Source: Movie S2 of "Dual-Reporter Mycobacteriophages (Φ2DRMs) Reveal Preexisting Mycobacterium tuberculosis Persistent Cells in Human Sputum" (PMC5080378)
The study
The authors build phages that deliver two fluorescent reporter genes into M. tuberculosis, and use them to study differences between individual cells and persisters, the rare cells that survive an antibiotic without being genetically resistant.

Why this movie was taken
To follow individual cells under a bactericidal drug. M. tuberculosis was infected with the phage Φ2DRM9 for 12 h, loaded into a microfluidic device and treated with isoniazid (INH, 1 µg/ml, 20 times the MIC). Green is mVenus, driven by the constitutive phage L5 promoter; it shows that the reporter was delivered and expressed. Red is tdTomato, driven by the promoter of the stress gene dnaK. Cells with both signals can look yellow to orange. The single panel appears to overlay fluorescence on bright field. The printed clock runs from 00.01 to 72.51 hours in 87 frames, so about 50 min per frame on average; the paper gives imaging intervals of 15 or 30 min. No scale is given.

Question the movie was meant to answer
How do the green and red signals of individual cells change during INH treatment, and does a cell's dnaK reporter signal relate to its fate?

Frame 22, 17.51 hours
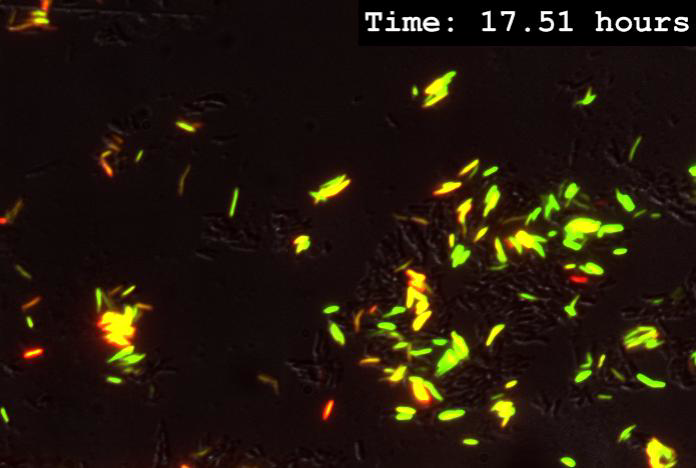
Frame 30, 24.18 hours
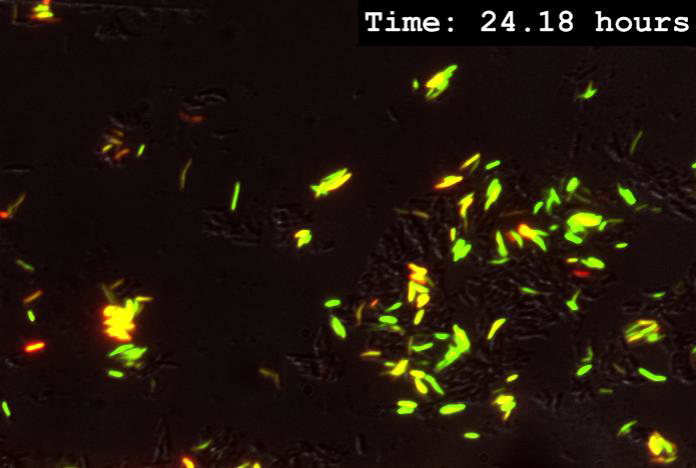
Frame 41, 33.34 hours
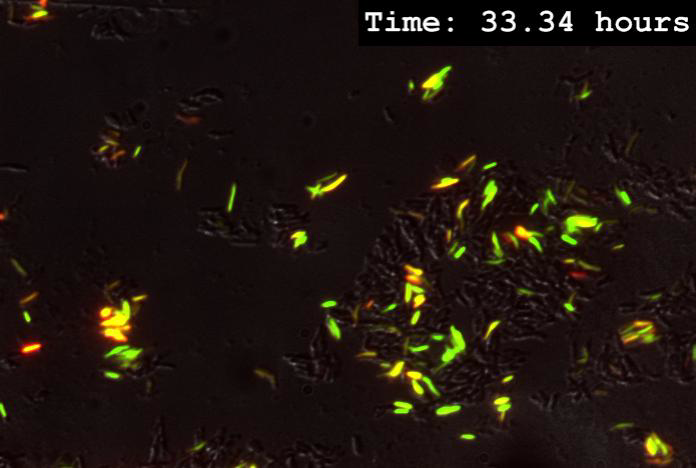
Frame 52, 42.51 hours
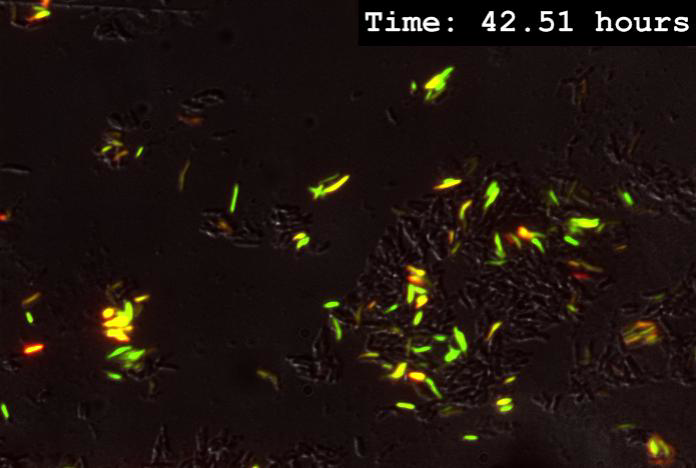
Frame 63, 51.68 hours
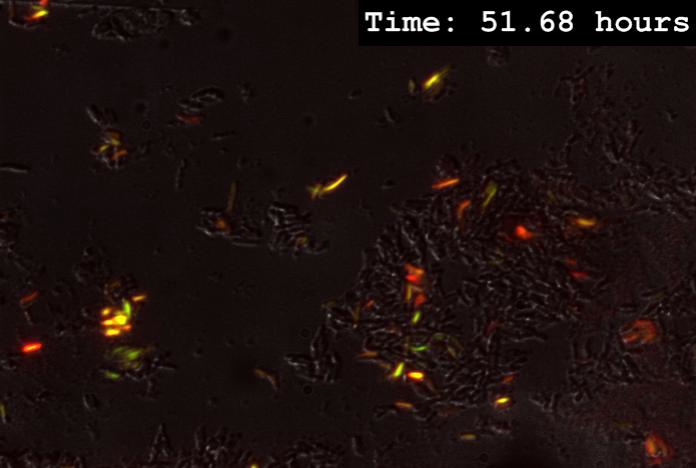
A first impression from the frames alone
Areas of unlabelled bacilli seem to expand during isoniazid. Seen: by 17.5 h these places show few outlines. By about 40-60 h the group nearer the colony is a compact cluster, outlines surround the left-hand clump, and rods occupy ground at the lower right that looked nearly bare. Known: M. tuberculosis can make limited divisions before isoniazid stops growth, and in M. smegmatis division and death can continue together under this drug. Inference: cells without reporter may be multiplying unseen, so 'no growth' would hold only for labelled cells. Alternatives are settling from the flow, emptied labelled cells becoming visible, and better bright-field contrast as fluorescence falls. The last probably explains much of it, but less easily an increase in a group's extent.

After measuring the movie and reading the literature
Unlabelled bacteria show no measurable spread under isoniazid
The two small groups of tuberculosis bacteria without reporter that seem to spread during isoniazid were already there in the first frame and kept their width, so the apparent spread looks like better visibility plus a few cells and particles that land suddenly; growth of single cells could not be measured well.

No raw bright-field frames and no growing untreated chamber exist here, so division of single unlabelled bacilli could not be tested directly. What can be tested speaks against expansion of the groups.

The first reader saw unlabelled Mycobacterium tuberculosis grow more conspicuous during isoniazid and asked whether they multiply unseen. The blue channel shows bright field almost without reporter signal, apart from compression ringing around bright cells. In it, 2 of 2 small groups between the left clump and the colony are present at the first frame. Their joint horizontal extent is steady, x 191-330 at frame 12 and 185-329 at frame 87. Of 41 elongated never-labelled ridges, 28 could be followed from frame 17 to 87; their median length ratio is 1.03 at mid time and 0.99 late. Individual values scatter (10 of 28 up and 10 of 28 down by about 15% late), so single-cell growth stays open. One clear rod keeps its length while its contrast rises 2.4-fold and falls, which shows that visibility can change alone.

The colony does not expand measurably: area strain is below 1% in 5 of 5 windows, where an artificial 5% expansion is recovered at 3.8-5.6%. Two windows have intervals just above zero, and one longer window recovers only half of the artificial expansion.

Some measurements go the other way. Group B's outlined area rises from 1089 px at frame 22 to 1633 at frame 87, though it was 1362 at frame 1. Over never-labelled ground, scaling to contrast removes the increase before 48 h, but texture rises after frame 62 by both methods.

Part of the change is arrival. At 5 of 6 positions chosen by eye, signal steps up within one to three frames: the lower-right V at frame 2, one object near frame 53, three at frames 62-63. Settling or dislodging by flow is inference. The cluster near the colony becomes legible as the bright cells in it dim.

The late change coincides with a collapse of green: 42 of 48 labelled objects drop below half their frame-60 value in frame 62. The synchrony is seen; a disturbance of chamber or imaging is untested. It is a caution when reading survival from this movie.

Movie S1, untreated, does not expand either, so it is no growing control. Fig 5 follows labelled cells only; Figs 1, 2 and 4 do not bear on this. The nearest opened paper reports an 8 h rise in M. smegmatis number under isoniazid. Nothing new remains: a visibility artefact with some deposition, about 85% likely.

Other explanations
(a) Multiplication of unlabelled bacilli, about 5%, as local division only. For: 10 of 28 ridges lengthen by over 15% and two strain intervals sit just above zero. Against: as many shorten by late time (10 of 28), median ratios 1.03 and 0.99, strain below 1%, extent steady.
(b) Formerly labelled cells becoming visible as they dim: contributes near the colony and at lower right. Against it as the main cause: 12-13% of new outline pixels lie on formerly labelled ground (base 26%), a biased count because labelled pixels were already included at f22.
(c) Settling or dislodged material: contributes; 5 of 6 chosen arrivals step up. The source of the material is untested.
(d) A disturbance of chamber or imaging near 50 h: 42 of 48 labelled objects fall below half their f60 green in the same frame, f62, as texture spreads. Background medians do not change. Against a pure exposure change: the f63/f60 ratio varies between objects (5-95%: 0.06-0.54). Synchrony is seen, cause is untested; about 50% as cause of the late texture.

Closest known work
Nearest: PMC5589797 (passages opened), M. smegmatis under INH 50 µg/ml in a microfluidic device; wild-type cell number rises for 8 h by continued division, then lysis exceeds division, then they roughly balance. Same drug and kind of assay; different species and dose, and such a rise is not measured here. PMC6266593 (passages opened), M. smegmatis PBP mutant under INH, division and lysis counted every 4 h; same assay, different species. PMC12065818 (passages opened), M. bovis BCG area growth on chip with INH; cites Wakamoto et al. on M. smegmatis, which I did not find or open. Left as new: nothing.

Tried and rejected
Fixed-threshold footprints per region rise in several regions (group A 0.227 -> 0.367, group B 0.471 -> 0.544, colony 0.592 -> 0.614, f1-f87) but are confounded by contrast and ringing. Group boxes in a check clipped the width and were redone. The left-clump rod in a check jumped to a wrong feature at f67-73. A check returned nothing; split into checks. Automatic ridge lengths are too noisy for single cells. Movie S1 failed as a growth control; synthetic expansion used instead. Literature searches found no closer M. tuberculosis movie study in the listed results.

